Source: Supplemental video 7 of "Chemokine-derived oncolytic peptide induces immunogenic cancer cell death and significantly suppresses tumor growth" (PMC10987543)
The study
CKS1 (chemokinostatin-1) is a 24-amino-acid peptide derived from the chemokine CXCL1, first described as anti-angiogenic. The authors test what it does to cancer cells in culture and to mouse tumours.

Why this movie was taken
It examines mitochondria in live 4T1 cells (mouse triple-negative breast cancer line) treated with 100 µM CKS1. Cells were stained with JC-1, a cationic dye that accumulates in mitochondria: red is its aggregate form, seen when mitochondrial membrane potential is high; green is its monomer form, seen when the potential is low; overlap looks yellow. Blue is not explained in the caption; it is probably the nuclear dye Hoechst 33342, listed in the methods. Single panel, a zoomed-out version of Supplemental video 6. Fluorescence imaging, one frame per minute, 31 frames; the clock (min:s) runs from -05:00 to 25:00, with CKS1 added at time 0. Negative times are before treatment. Scale bar 50 µm. No untreated control is shown in this movie.

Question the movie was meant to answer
Does mitochondrial membrane potential, read out by JC-1 colour, change in 4T1 cells after CKS1 is added, and if so when and in which cells?

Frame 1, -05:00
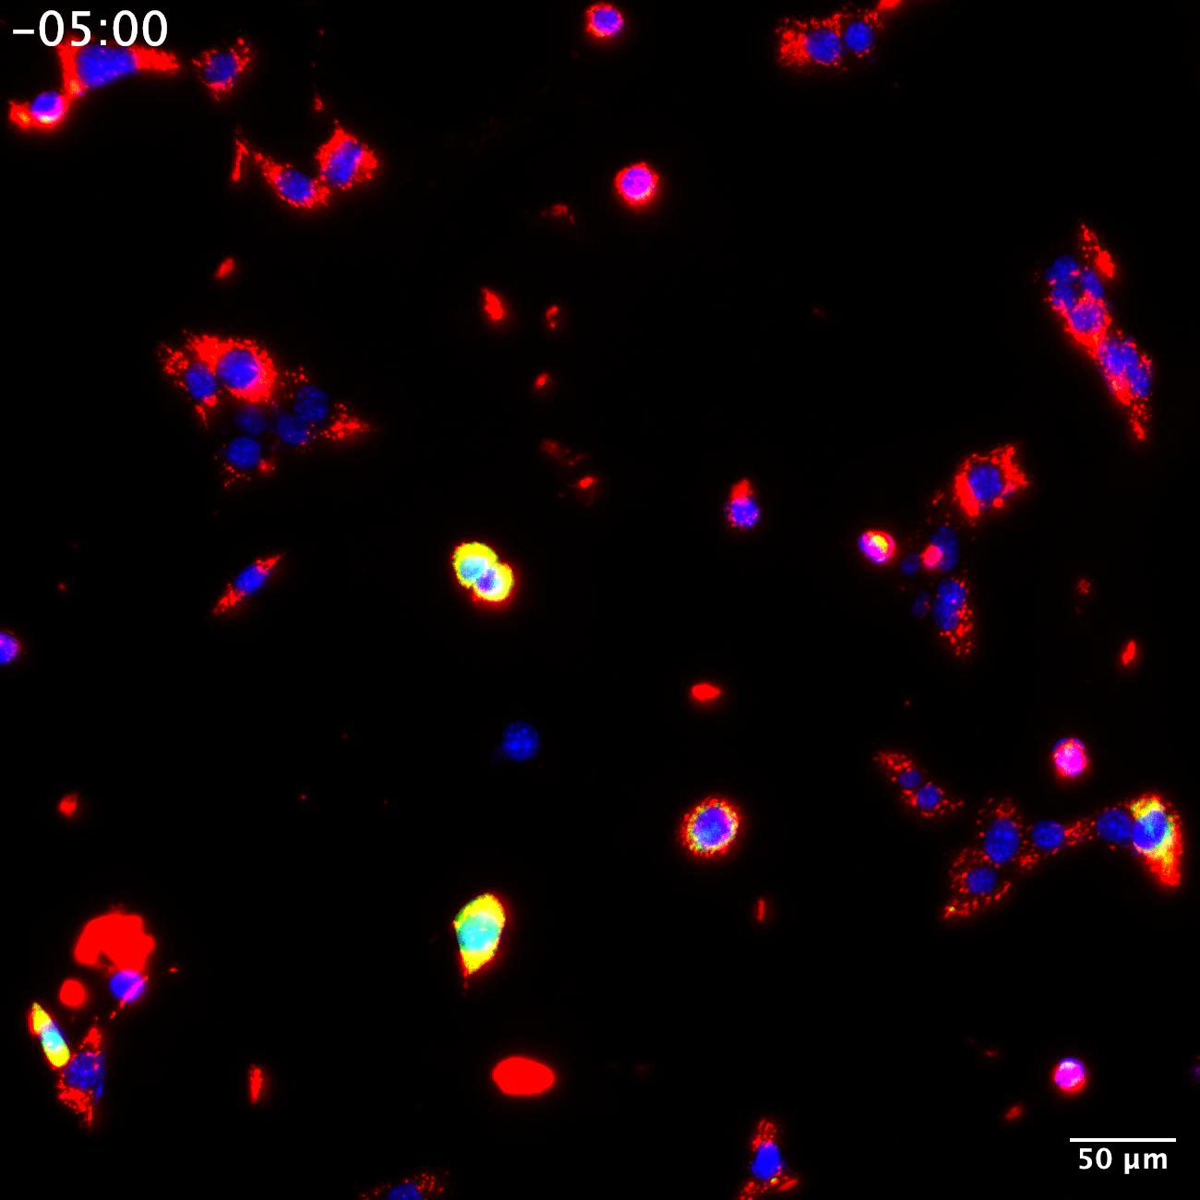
These mouse 4T1 breast cancer cells keep their mitochondria polarised by pumping protons out across the inner membrane as electrons pass down the respiratory chain, and the resulting voltage, negative inside, drives ATP synthesis and protein import. It also draws in cationic JC-1, which aggregates where it is concentrated enough; if the voltage collapses, dye leaks into the cytosol and nucleus as monomer. CKS1 arrives in five minutes, so this frame is baseline.

Most attached, spread cells hold polarised mitochondria now: aggregate signal forms grains and dense networks around nuclei (probably Hoechst-stained). Little monomer shows, but the display cuts off weak monomer, so these cells may hold some. The population is already mixed, though. A few cells, including a touching pair, a compact tapered cell and one at the end of a chain, carry strong monomer along with aggregate, in some cases over the nucleus as well. They may be partly depolarised, or simply loaded with more dye, since display saturation hides the ratio. Several rounded cells are probably detaching, dividing or dying. One isolated nucleus has almost no JC-1 around it, suggesting a dead or unloaded cell, and bright aggregate bodies without nuclei are probably fragments or dye deposits. Any CKS1 effect must therefore appear as change within cells that are aggregate-dominated now.

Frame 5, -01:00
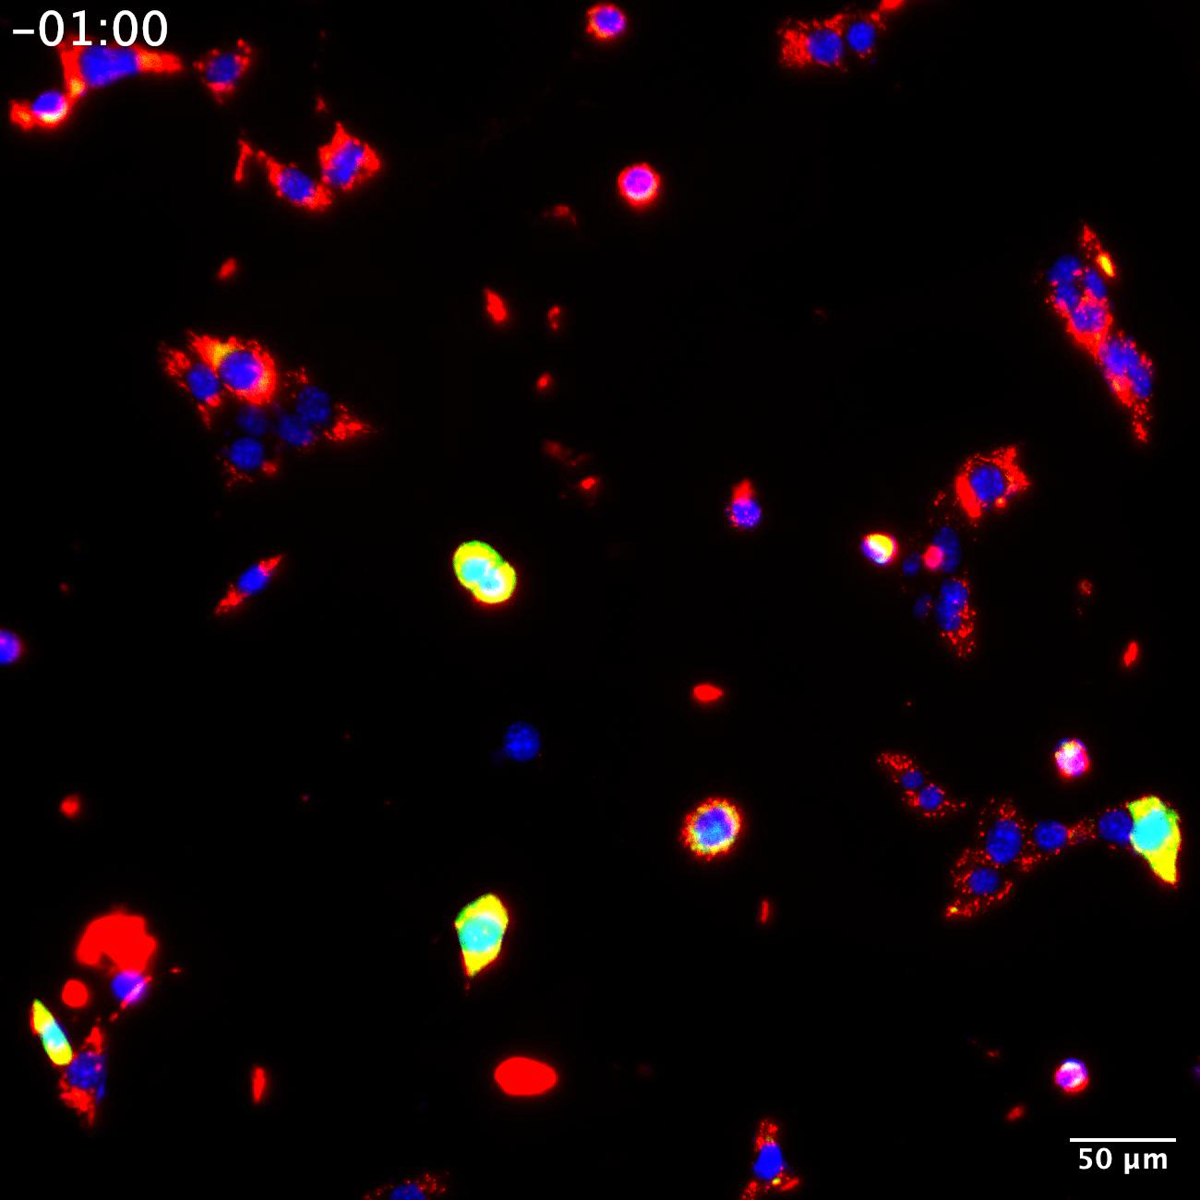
Some cells are already releasing JC-1 monomer before any CKS1 is present, so the baseline is drifting. The cell at the chain's end changes most: its monomer, first concentrated around the nucleus, spreads over the nucleus and into the tapered tail, mostly by -03:00, and fills the cell by -01:00. Its aggregate falls by nearly a tenth meanwhile, probably more where the signal is saturated. This exchange fits mitochondria losing voltage and dye leaking into cytosol and nucleus; a fixed difference in dye loading cannot explain it.

The touching pair loses a little aggregate as it gains monomer, several rounded cells gain monomer, and a patch appears beside one nucleus in the left-hand cluster. Most spread cells, with sparse, granular aggregates, hold their aggregate signal almost steady. The responders are mainly rounded or heavily loaded cells, so they were probably already stressed, or repeated illumination of concentrated JC-1 is damaging their mitochondria. Continued dye redistribution is also possible. Later monomer gains must exceed this pre-treatment trend before CKS1 can be credited.

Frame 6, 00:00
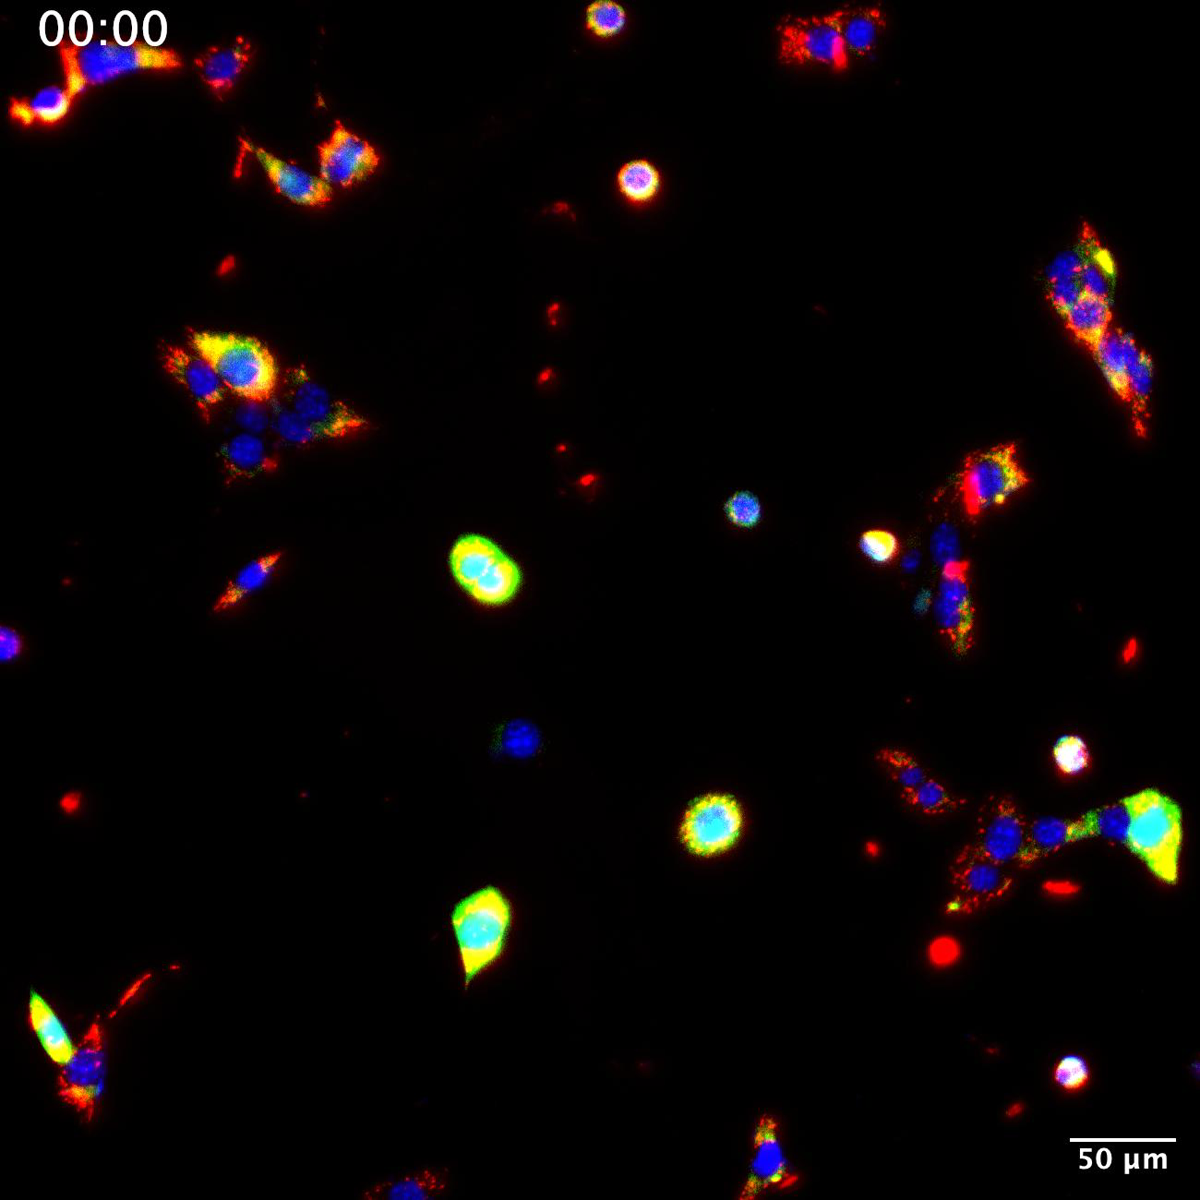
CKS1 has probably just reached the 4T1 cells: the large aggregate bodies and a nucleated cell or remnant beside one vanish while others appear elsewhere, as expected if added liquid swept loose material away. Monomer JC-1 appears at the same moment across much of the population, in the heavily loaded cell of the left-hand cluster, the elongated cell above it and its neighbour, and the right-hand clusters. This is weak evidence for sudden voltage loss. The large rounded cell more than doubles its monomer here, yet the authors' close-up of that cell (Supplemental video 6) shows no rise in this minute, so the display is probably now revealing weak monomer that was already present. The isolated nucleus's faint monomer may be revealed in the same way.

Aggregate is the safer readout. It was steady in most cells before addition and now slips only slightly, except in the elongated cell, which loses about 15 percent and may be starting to depolarise. Granular cells in the lower chain barely change. Mixing, vehicle or altered dye concentration could contribute, and no control separates them from CKS1.

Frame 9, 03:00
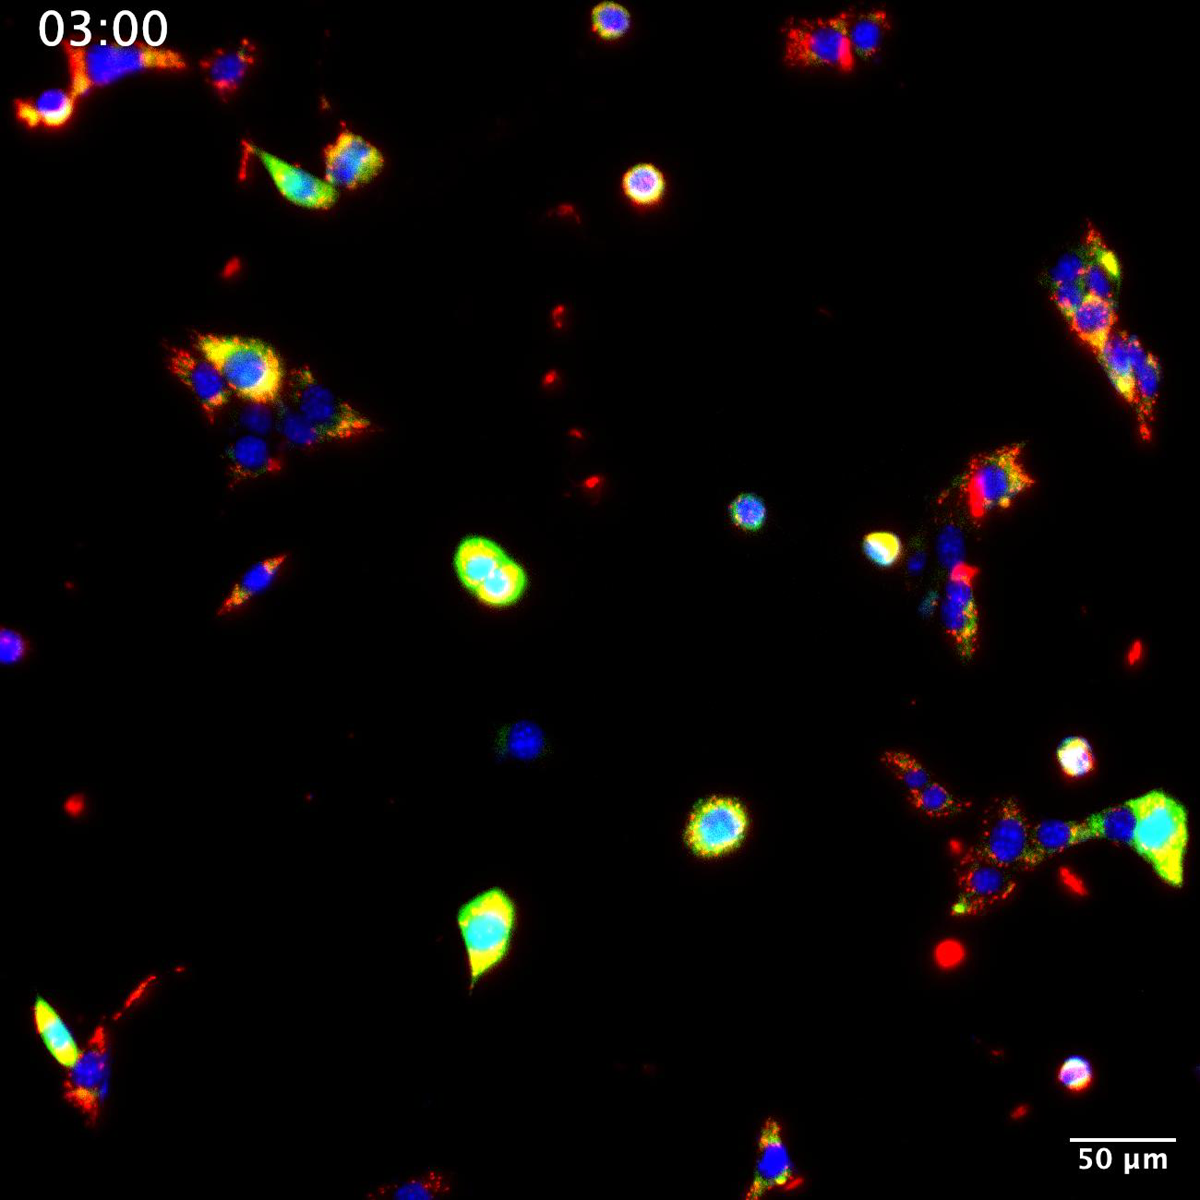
The clearest mitochondrial collapse so far is in the elongated 4T1 cell above the left-hand cluster: over three minutes its aggregate signal gives way to monomer, which fills the cytoplasm and covers the nucleus. Aggregate is now about a third below baseline while monomer has doubled since time 0, and the monomer kept rising at 01:00 when most other cells dimmed. Loss of inner-membrane voltage and dye escape explain this better than extra dye loading or a brightness change. Its touching neighbour starts the same exchange, losing over a quarter of its baseline aggregate as monomer climbs between 02:00 and 03:00, though a grainy rim remains.

The rest of the population does not follow at this pace. Most other cells lose only about 10 to 20 percent of their aggregate, and cell-free deposits fade by a similar amount, so bleaching or dilution of the dye by the added liquid may account for it. Granular cells in the lower chain keep their grains. The elongated cell and its neighbour held steady aggregate before treatment, so their timing fits CKS1, but no control excludes handling stress or light damage.

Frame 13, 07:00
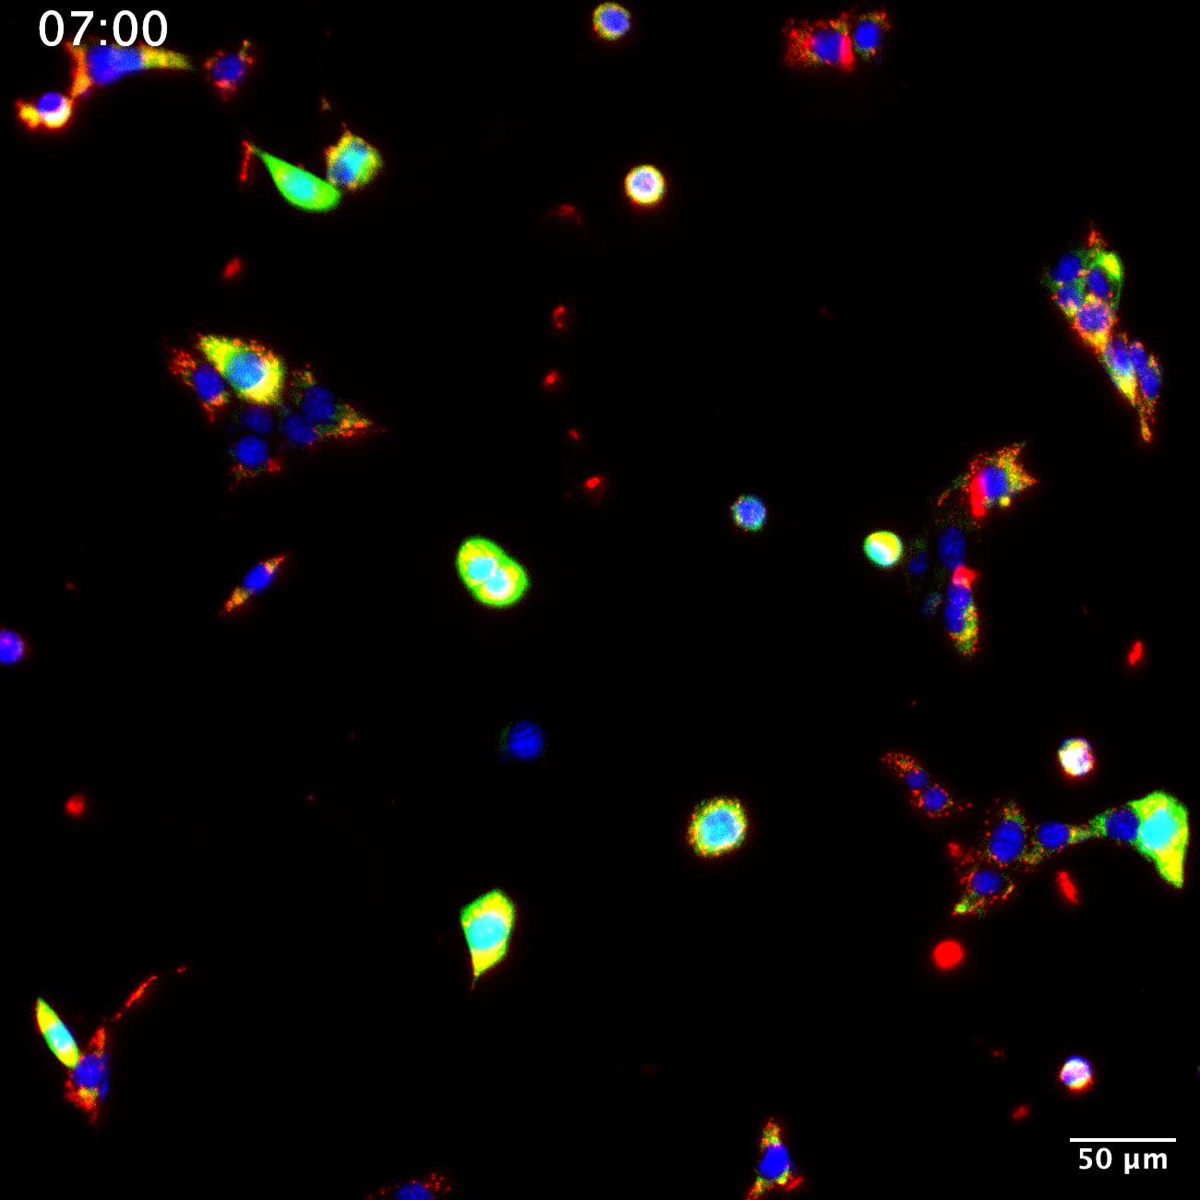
Mitochondrial depolarisation now progresses cell by cell rather than as a single wave. The elongated 4T1 cell loses most of its remaining aggregate patches and is left with almost uniform monomer, so its collapse looks nearly complete. Its touching neighbour follows more slowly, with monomer building up over the cytoplasm and nucleus while some aggregate persists at the rim.

New monomer gains appear elsewhere. In the upper right-hand cluster, one cell's small monomer-rich patch expands around its nucleus, and a rounded cell beside the middle cluster shifts from mixed signal toward monomer. The heavily loaded cell in the left-hand cluster shifts the same way, though more weakly.

Many granular cells, including most of the lower chain, still keep aggregates. Staggered timing would fit cells differing in respiratory reserve, stress or peptide uptake; in the authors' tagged-peptide movie (Supplemental video 2), cells fill with CKS1 abruptly and minutes apart. The rounded and heavily loaded cells were already drifting, so CKS1 may be hastening a decline in them, but the elongated cell and its neighbour held steady aggregate before treatment. Accumulating light damage remains possible.

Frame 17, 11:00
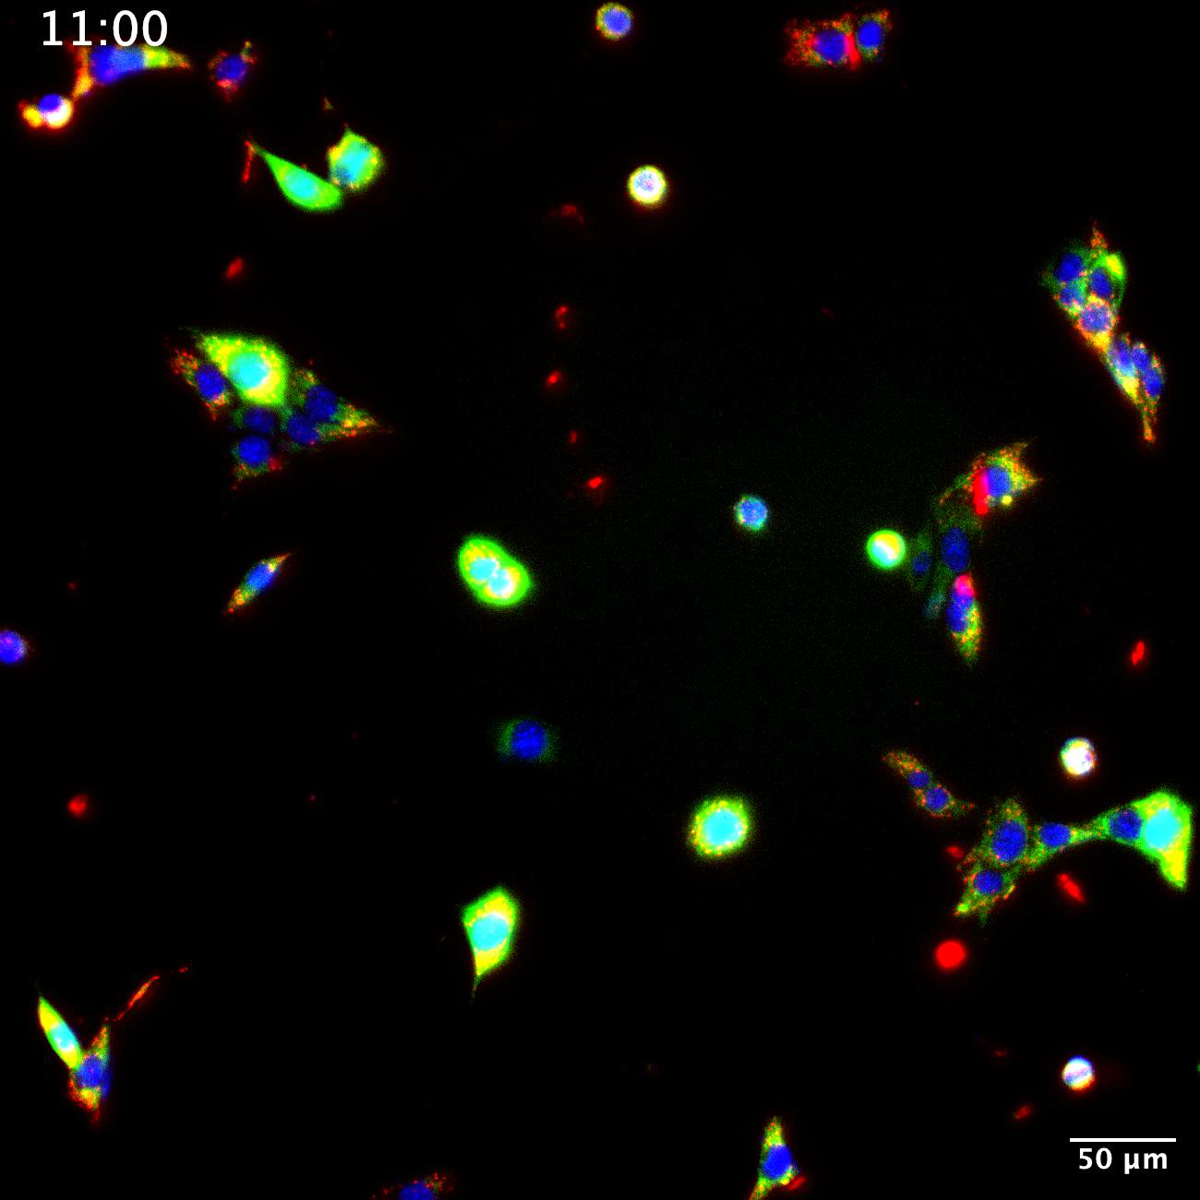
Most of the monomer gain in this interval is not mitochondrial. Between 08:00 and 09:00 nearly every 4T1 cell brightens by a similar amount whether its monomer was weak or strong, and the cell-free medium brightens too, most toward mid-field. That pattern fits added background light, from detection or dye in the medium, perhaps released by cells outside the view, better than voltage falling everywhere at once. Granular cells in the lower chain show this: monomer appears to spread through their cytoplasm, yet their aggregate grains stay as numerous and nearly as bright as at 07:00, so their mitochondria probably remain polarised. Faint cells in the middle cluster and the isolated nucleated cell brighten in the same step.

Two cells have a better case. The elongated cell's neighbour gains monomer over cytoplasm and nucleus and keeps it, although a thin rim of aggregate grains persists, so its depolarisation is substantial but incomplete. The heavily loaded left-hand cell begins to gain before the step and ends monomer-dominated. Neither recovers by 11:00. CKS1 could be driving this, but light damage remains possible.

